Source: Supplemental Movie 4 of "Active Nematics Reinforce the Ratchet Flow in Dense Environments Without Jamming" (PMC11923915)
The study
The authors grow mouse neural progenitor cells as dense layers on PDMS substrates patterned with ridges, and ask how the shape of the surroundings affects the cells' collective movement. These cells are elongated and line up with their neighbours along their long axis.

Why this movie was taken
To follow individual cells inside a channel made of repeated ratchet segments. Nuclei are labelled with H2B-mCherry (white). Yellow lines sketch the ratchet boundaries; the further yellow lines inside each segment are not explained separately in the text. Each segment has a wide opening (470 µm, left in this view) and a narrow gate (50 µm, right). The walls are about twice the height of a cell, so cells can hardly cross them. Magenta circles mark tracked nuclei and coloured lines are their trajectories; the colours probably encode time, as in a related figure. Single panel, live fluorescence, images every 6 min, printed clock 0.0 to 17.5 hours. Scale bar 100 µm.

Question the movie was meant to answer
How do individual cells move over time within the ratchet segments, and do their paths show any pattern in direction?

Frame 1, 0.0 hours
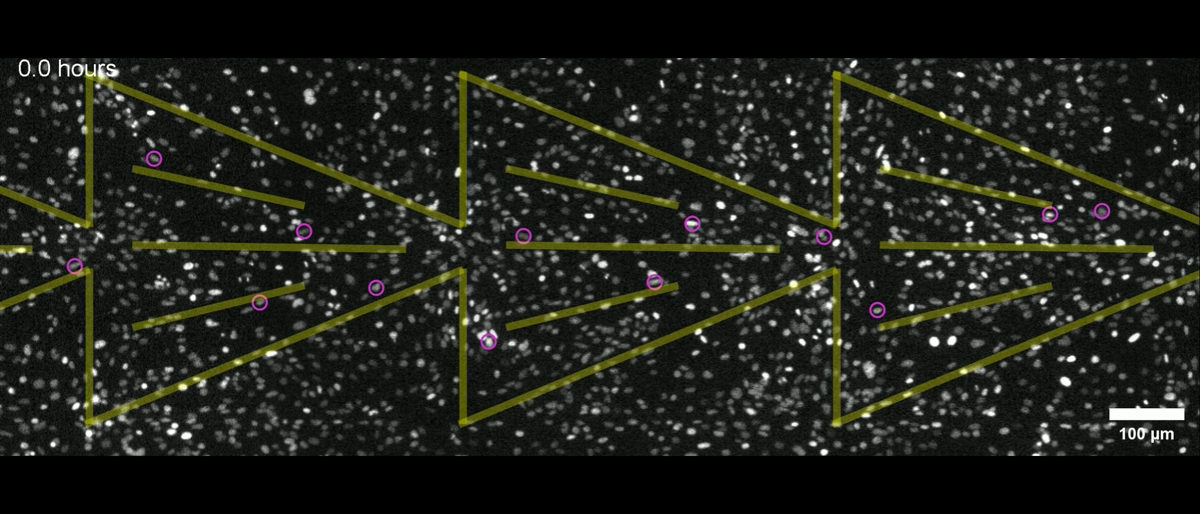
Neural progenitors form a dense layer here, both within the ratchet segments and in the pockets and strips outside their walls. Each H2B-mCherry nucleus marks one cell; the cell bodies, their protrusions and their contacts are unlabelled. In culture, such progenitors crawl by actomyosin-driven protrusion and contraction. Crowding makes these elongated cells align like rods in a nematic, and in this kind of layer a cell can usually travel either way along its long axis. Alignment therefore sets an axis of movement but not a direction along it.

The ratchet tests whether shape can supply that direction. Walls too tall to cross easily should align cells along them, and because each segment tapers from a wide opening to a narrow gate, its two ends are not equivalent. The inner lines mark further ridges: the paper's bright-field movie of the whole device shows them with the same contrast as the walls. They probably fan the alignment toward the gate.

At the start, nuclei occupy both the wide regions and the gates, so cells already link neighbouring segments. Some nuclei are stretched along the channel, including a tracked one upstream of a gate and one beside the midline ridge, but others are round or obliquely oriented, so nuclear shape is only a partial guide to cell alignment. The tracked cells are scattered through the segments and have no paths yet, so no directional preference can be read.

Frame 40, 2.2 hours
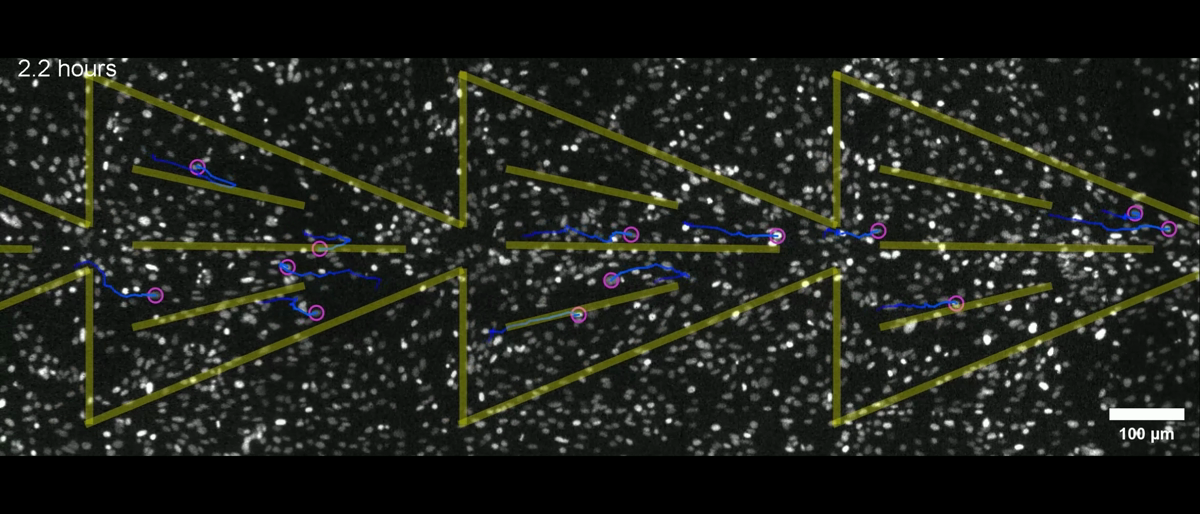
The progenitors are crawling in both directions along the local channel axis, but with a real surplus toward the gates. Eleven of 13 tracked cells sit further that way than at the start, and nuclei throughout the channel agree: about 61% of clear steps are gateward, a net drift near 9 µm/h. The bias lies in how often cells step each way, since gateward and wideward steps are almost equally fast. The fastest tracked cells cover about 140–160 µm in 2.2 hours, around 70 µm/h. Two cells that began just short of gates pass into the next segment's wide end.

The axis seems locally guided, since a cell in the lower part of the middle segment follows the slanted inner ridge before edging away from it. Direction is not locked: two cells advance then back up partway, one turns after about 0.7 hours and ends behind its start, and another heads toward the wide end almost throughout. Many close neighbours step in opposite directions, which argues against the layer flowing as one sheet. Reversals probably reflect front and rear swapping in elongated cells, though polarity is unlabelled.

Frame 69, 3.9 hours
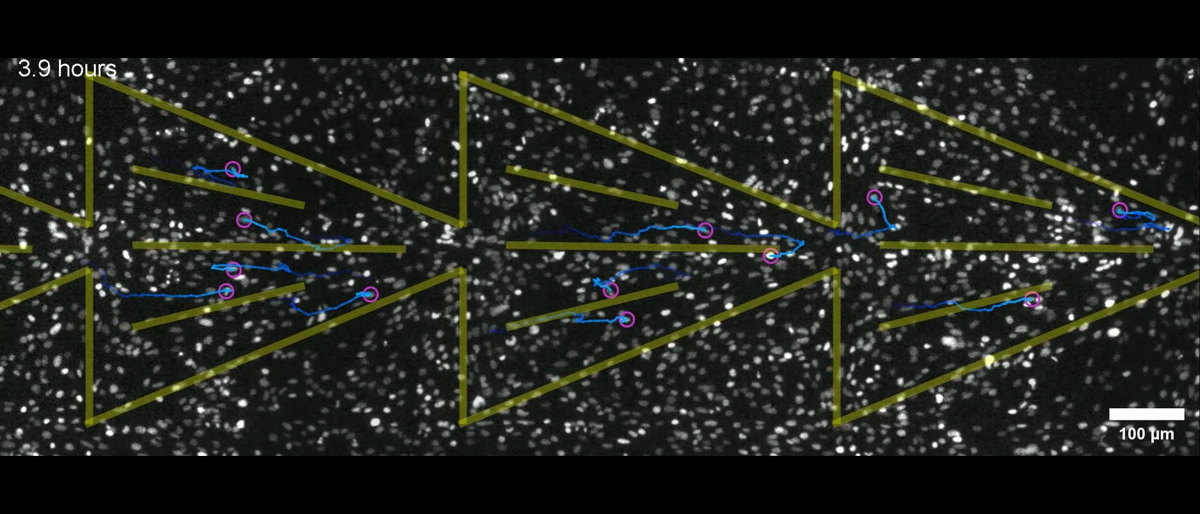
The progenitors are still crawling both ways along the channel, and reversals are now common enough to erode the early gateward lead. Six of the twelve cells still marked made clear progress toward their gates, three lost ground, and three ended near where they began. Across the whole channel the surplus also shrinks, to about 53% of nuclear steps and a drift near 2 µm/h. The quickest run is wideward: a first-segment cell covers about 100 µm in an hour, then turns and gives back about 30 µm, while the best gateward cell manages about 85 µm in an hour. Cells heading for the wide end are therefore not slower, and the bias lies in how often, or for how long, cells travel each way.

No tracked cell passes a gate. One nears the middle segment's gate, then doubles back around the midline ridge's tip, while the cell that had entered the last segment turns sideways in its wide end, where guidance may be weaker.

In the last segment, a cell crosses the lower inner ridge obliquely, then runs alongside it, so the ridge steers cells without fully blocking them. Crowding or contact with neighbours could trigger the turns, but neither polarity nor contacts are visible.

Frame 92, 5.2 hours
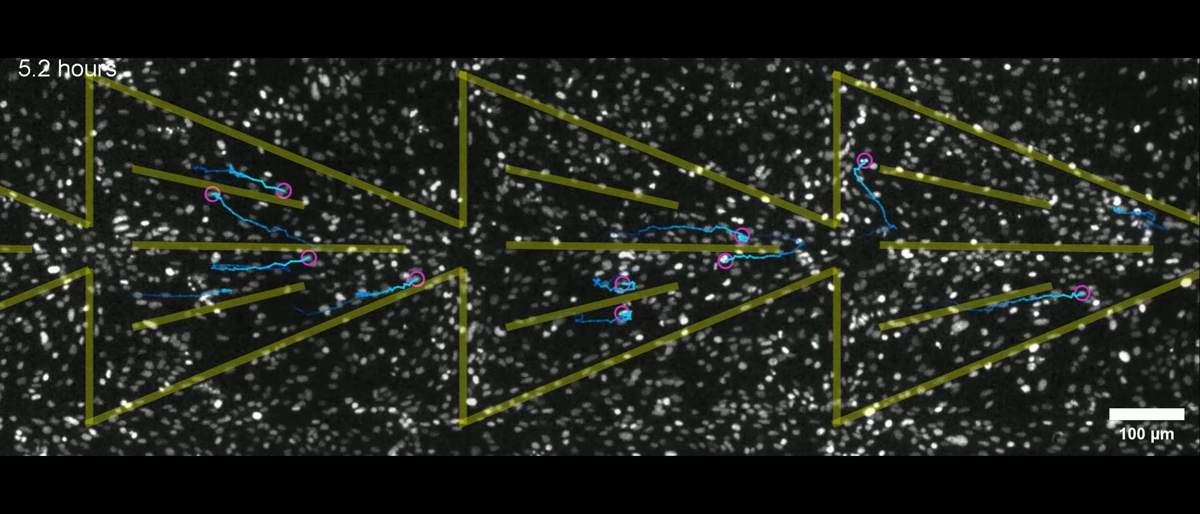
The progenitors regain some gateward ground: of ten cells still tracked, five advance clearly toward their gates, two move toward the wide end, two stall astride the middle segment's lower inner line, and one drifts across its segment's wide end. The fastest, in the first segment, has reversed its earlier wideward course and covers about 100 µm beside the midline (~75 µm/h). None passes a gate.

Neighbouring cells still disagree. Near the middle segment's midline, two pass in opposite directions on either side of the line, again arguing against a single flowing stream.

Guidance looks local. A first-segment cell hugs the slanted outer wall toward the gate, while another follows the upper inner line. In the last segment, a cell runs on past the lower inner line's end without veering to the wall, perhaps held by aligned neighbours or its own persistence. The sideways cell starts turning gateward near the upper inner line's tip, a possible guidance cue.

Two tracks end mid-segment, for unknown reasons, so the tally remains suggestive.

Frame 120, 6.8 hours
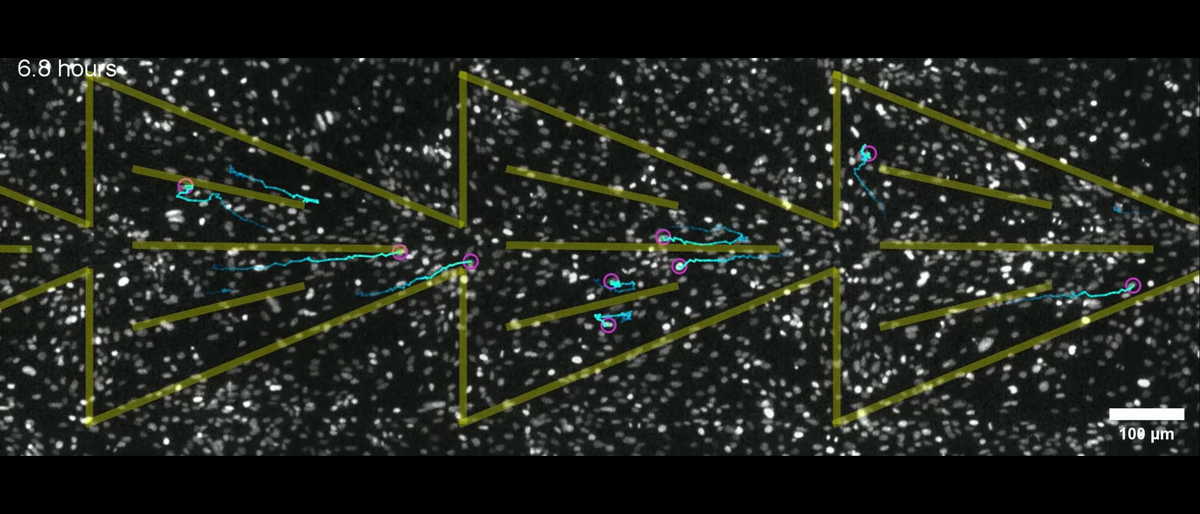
The progenitors keep shuttling along the channel axis, with no uniform drift. Three of the nine cells still tracked advance clearly toward their gates, and the one following the first segment's outer wall has just passed through, the first tracked crossing since 2.2 hours. The fastest covers about 120 µm beside the midline (~75 µm/h), extending its earlier gateward run.

In the middle segment, a cell that was heading gateward turns around and runs about 110 µm toward the wide end (~70 µm/h), overtaking the wideward cell across the midline. Similar speeds in both directions again suggest that any bias lies in switching or persistence. The turn without a tip to round fits a front-rear polarity swap, perhaps triggered by contact, though neither is visible.

Other cells mostly dither: two shift back and forth near the lower inner line, and another wideward cell turns briefly and stalls by the first segment's upper inner line. The sideways cell has not yet made the gateward turn suggested earlier; it lingers near the line's tip.

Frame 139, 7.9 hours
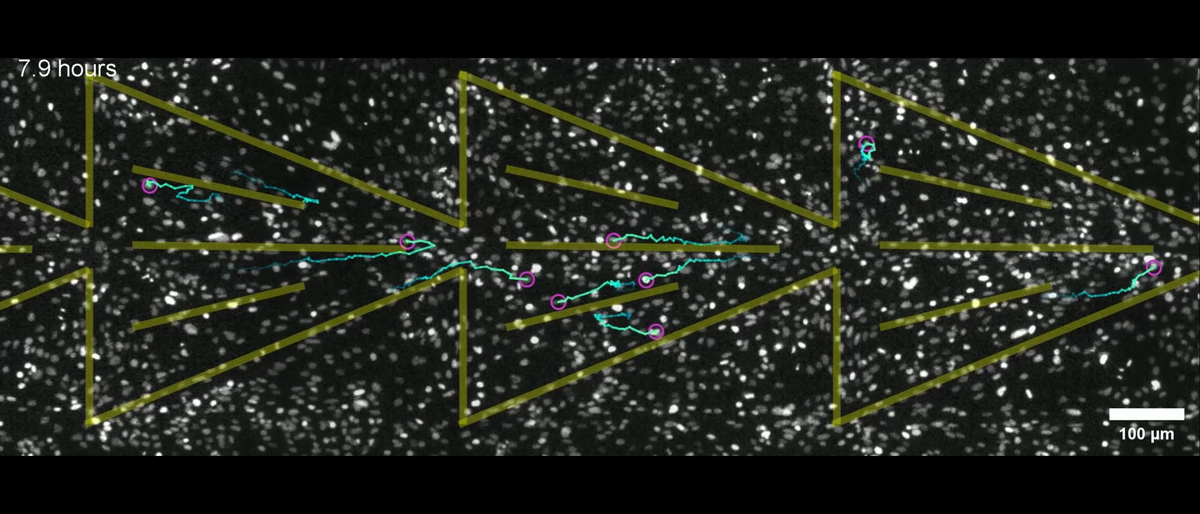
The progenitors still crawl both ways. The tracked sample leans toward the wide ends this hour: of nine cells, four move that way, three move gateward, and two make little net progress. The layer around them does not follow, since about 57% of clear nuclear steps in the channel remain gateward, a net drift near 6 µm/h. The swing therefore reflects which few cells were tracked, laid over a weak bias that continues.

Two cells that had been dithering either side of the middle segment's lower inner ridge now commit in opposite directions. One runs about 75 µm wideward roughly parallel to that ridge, while the other goes about 60 µm gateward, angling toward the outer wall. Dithering therefore looks like a pause before a new run, probably while front-rear polarity is unsettled.

Reaching a gate does not ensure passage. The first segment's fast cell stops roughly 40 µm short, then doubles back past the midline's tip on its other side, as a middle-segment cell did earlier. Crowding or converging alignment could favour such turns. By contrast, the cell that crossed keeps going about 75 µm into the next segment, so the widening does not immediately turn it back. Every tracked crossing so far is gateward, but there are only three.

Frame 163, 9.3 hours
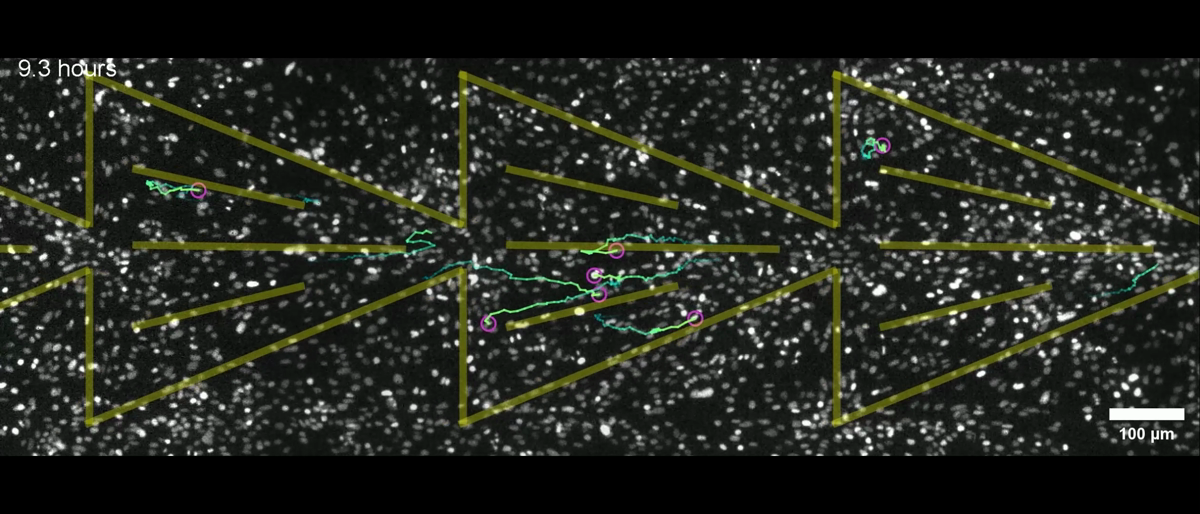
The progenitors keep running, pausing and reversing along the channel axis, and this interval leans gateward: of seven cells still tracked, three advance 55–100 µm, two run 70–95 µm wideward, one turns with little net gain, and the sideways cell edges about 20 µm gateward before stalling. Nuclei across the channel agree, drifting gateward at about 6 µm/h.

In the middle segment, the cell that came through the gate keeps going, slowing as it passes two wideward cells with nuclei about 25–30 µm apart. Neither side turns, so a near encounter does not necessarily trigger reversal. One of those wideward cells stalls just past the lower inner ridge's end. Near that end a cell divides: an untracked bright nucleus condenses into a bar at about 9.1 hours and has split into two daughters by 9.3. Proliferation therefore adds cells while the layer moves.

The midline cell crosses its ridge partway along while reversing, so ridges guide cells without confining them. The cell below the lower inner ridge instead pauses, then follows the outer wall gateward.

The first segment's fast cell turns gateward again, so its retreat was brief. Its track and another both end near gates, leaving their passage unknown and possibly undercounting crossings.

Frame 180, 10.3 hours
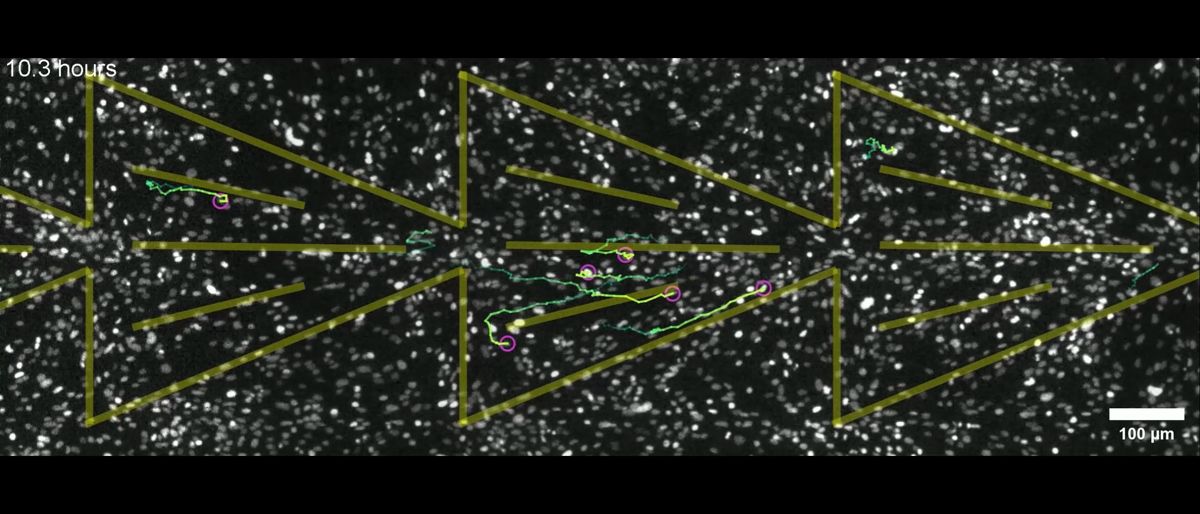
The tracked progenitors now lean clearly gateward, because wideward runs end and gateward runs continue. Of six cells tracked throughout, two run about 100 µm gateward, one advances about 30 µm before hesitating below the first segment's upper inner ridge, and three gain little. None ends with a substantial wideward gain. Across the channel the surplus is much smaller, about 56% of clear nuclear steps, so these six overstate it.

Both previously wideward middle-segment cells reverse. One slips a further 25 µm wideward over the first 0.4 hours, then turns and regains about 15 µm gateward. The other turns sideways in the wide end and rounds the lower inner ridge's tip to head gateward on its far side, passing beside the two newly divided daughters. That curved turn suggests gradual reorientation where guidance loosens, rather than an in-place front-rear swap.

The two runners, one that entered through the gate and one following the outer wall, average about 100 µm/h. Earlier cells matched this over single hours in both directions, so the runs stand out for lasting the whole interval, not for a gateward speed advantage.

No tracked cell crosses a gate, and the sideways cell's track ends, unexplained.

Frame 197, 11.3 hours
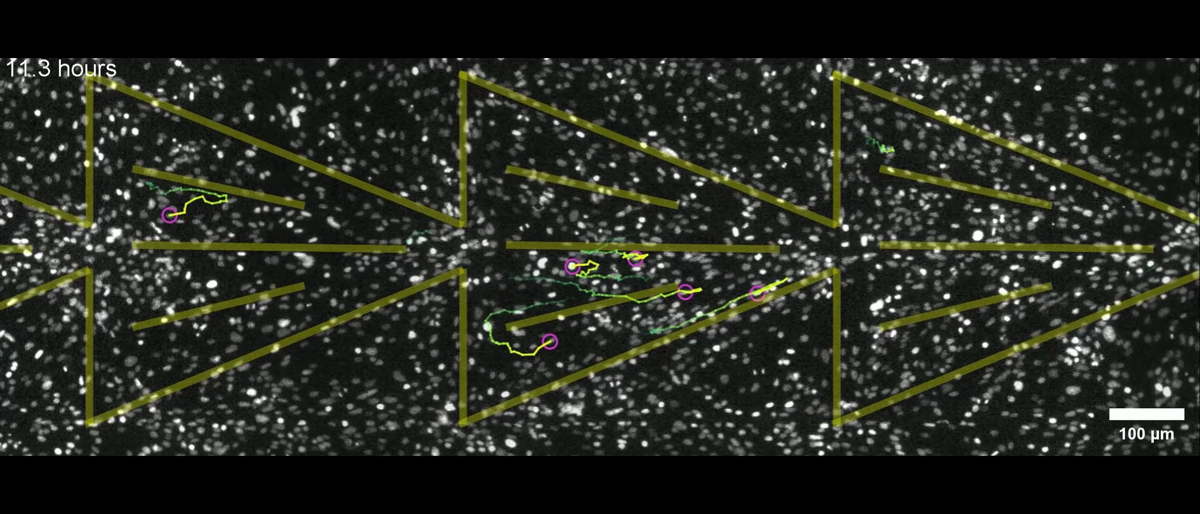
Both fast runners in the middle segment reverse before reaching the gate, but the layer does not turn with them: about 57% of clear nuclear steps in the channel remain gateward, a drift near 5 µm/h. The runner beside the outer wall advances about 30 µm, comes within roughly 65 µm of the gate, then backs up about 40 µm. The one near the lower inner ridge's end gains about 35 µm and gives back about half. Both closely retrace their paths, which fits front and rear swapping along a fixed axis. At the wall, however, the tracked nucleus meets another bright nucleus just as it turns, so the track may have passed from one cell to the other. The runners turn at about the same time, so a shared cause such as crowding near the gate is possible, but untested.

The cell that rounded the lower inner ridge's tip completes its curve and runs about 60 µm gateward, now rising parallel to that ridge. In the first segment, the hesitating cell instead commits to a run of about 70 µm wideward, and the two cells beside the middle segment's midline dither.

No tracked cell crosses a gate. Individual runs are thus short-lived while the layer's small bias persists.

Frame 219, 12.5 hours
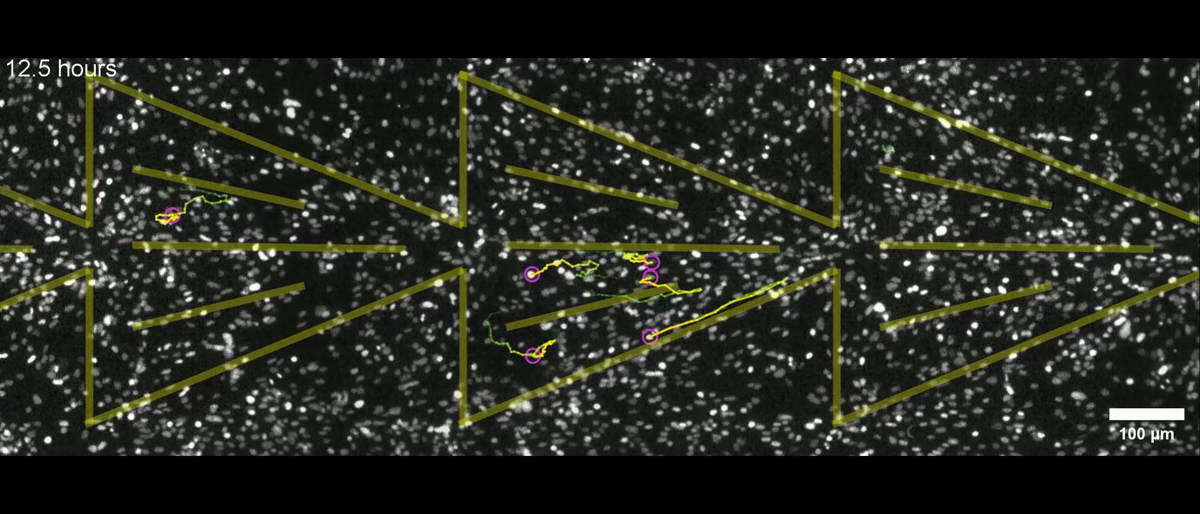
The tracked progenitors now lean toward the wide ends: of six cells, four end 30–155 µm that way, one gains about 20 µm gateward, and one finishes near where it began. The layer does not join them, still drifting gateward at about 5 µm/h, so a handful of tracks can point against the population. The cell beside the middle segment's outer wall dominates, running without a break for about 155 µm (over 120 µm/h), parallel to the wall. This is the fastest sustained tracked run so far. Its steadiness suggests stable front-rear polarity, with the wall supplying an axis but no fixed direction.

The other recent runner slides back about 60 µm past the lower inner ridge's end, then turns gateward again, so two cells that reversed together now behave separately; any shared trigger did not hold them in step. One midline cell commits to a wideward run of about 55 µm, while the cell that had rounded the ridge's tip reverses. The first-segment cell turns back after about 20 µm. No tracked cell crosses a gate.

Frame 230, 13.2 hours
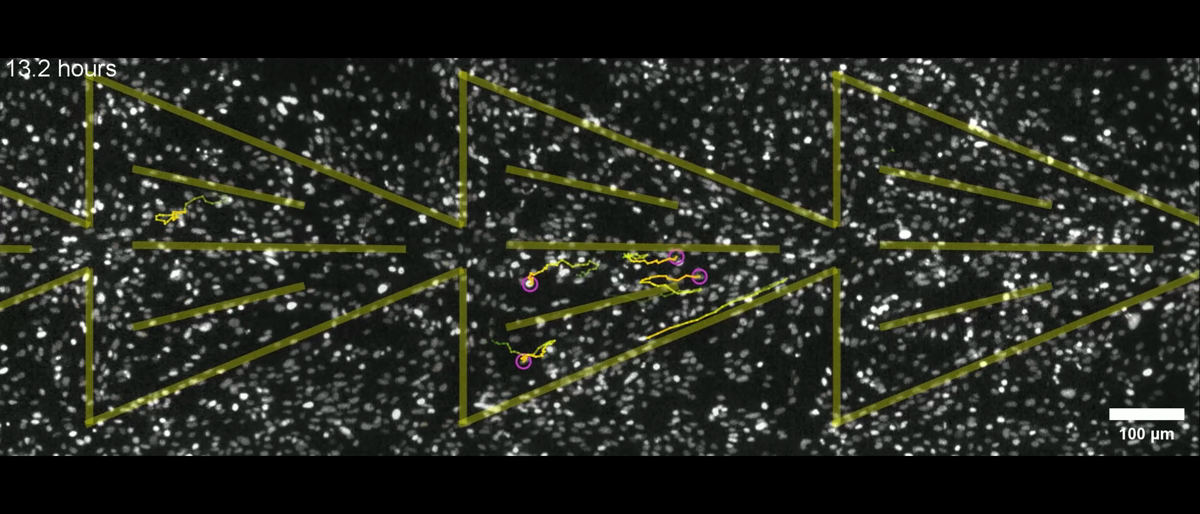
The progenitors lean gateward again, mainly because wideward runs stall while two neighbouring middle-segment cells advance together. The cell that had backed past the lower inner line runs about 65 µm (~95 µm/h), almost parallel to the midline, and regains the ground it had lost. It returns beside its old path, so the reversal cost time but no net position. The midline cell next to it first creeps, then speeds up, gaining about 35 µm. Their shared direction could reflect local coupling between aligned neighbours, but their different timing also fits independent runs.

Wideward persistence fades. The fast cell by the outer wall halts for about 0.2 h before its track ends, so its next direction is unknown. The cell below the lower inner line slips about 15 µm wideward, then stalls, and the other wideward cell shifts mostly sideways. The first-segment cell turns gateward for about 15 µm before its track ends too.

No tracked cell crosses a gate, and four tracks, all in one segment, cannot establish a bias.

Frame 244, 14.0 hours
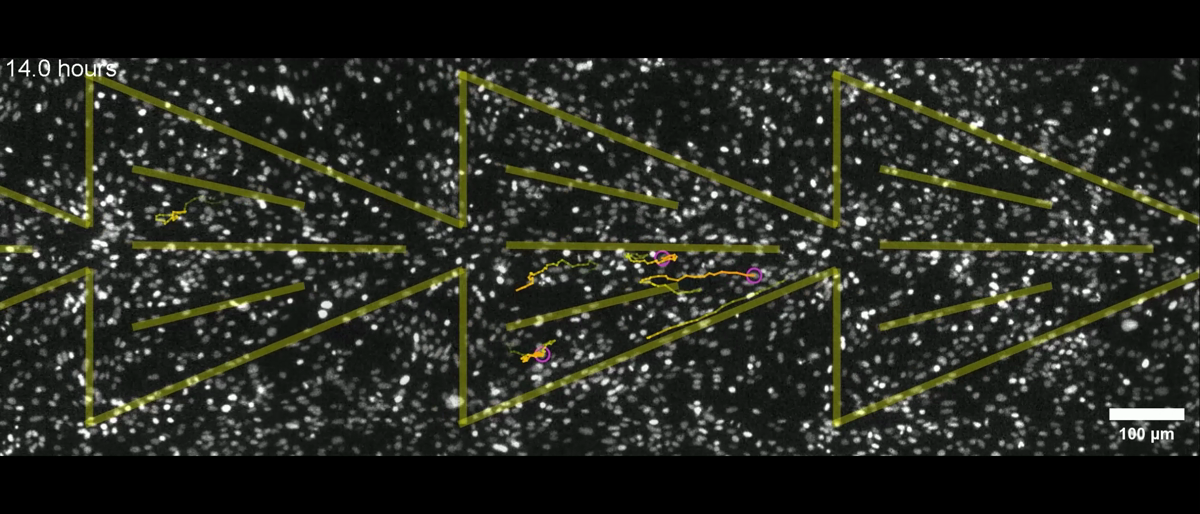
The progenitors still choose direction cell by cell: two middle-segment neighbours that had advanced together now part. The leading one moves about 15 µm at first, then accelerates to roughly 110 µm/h, gaining about 70 µm overall. It nears the midline's tip, still about 110 µm short of the gate. The midline cell stalls for about half an hour, then slips about 15–20 µm wideward. This weakens the idea that local coupling drove their shared advance and favours independent polarity.

The cell below the lower inner ridge turns gateward and gains about 25 µm, gives back about 10 µm, then regains it, so its stall was another prelude to reversal, though an unsteady one. The other wideward cell creeps about 20 µm farther before its track ends.

In the first segment below the midline, at least two brief pairs of bright bars look like separating chromosomes, so division is probably continuing and may locally disturb alignment.

No tracked cell crosses a gate, and with three tracks left, the gateward gain among them rests mainly on one run. Nuclei across the channel still drift the same way, at about 4 µm/h.

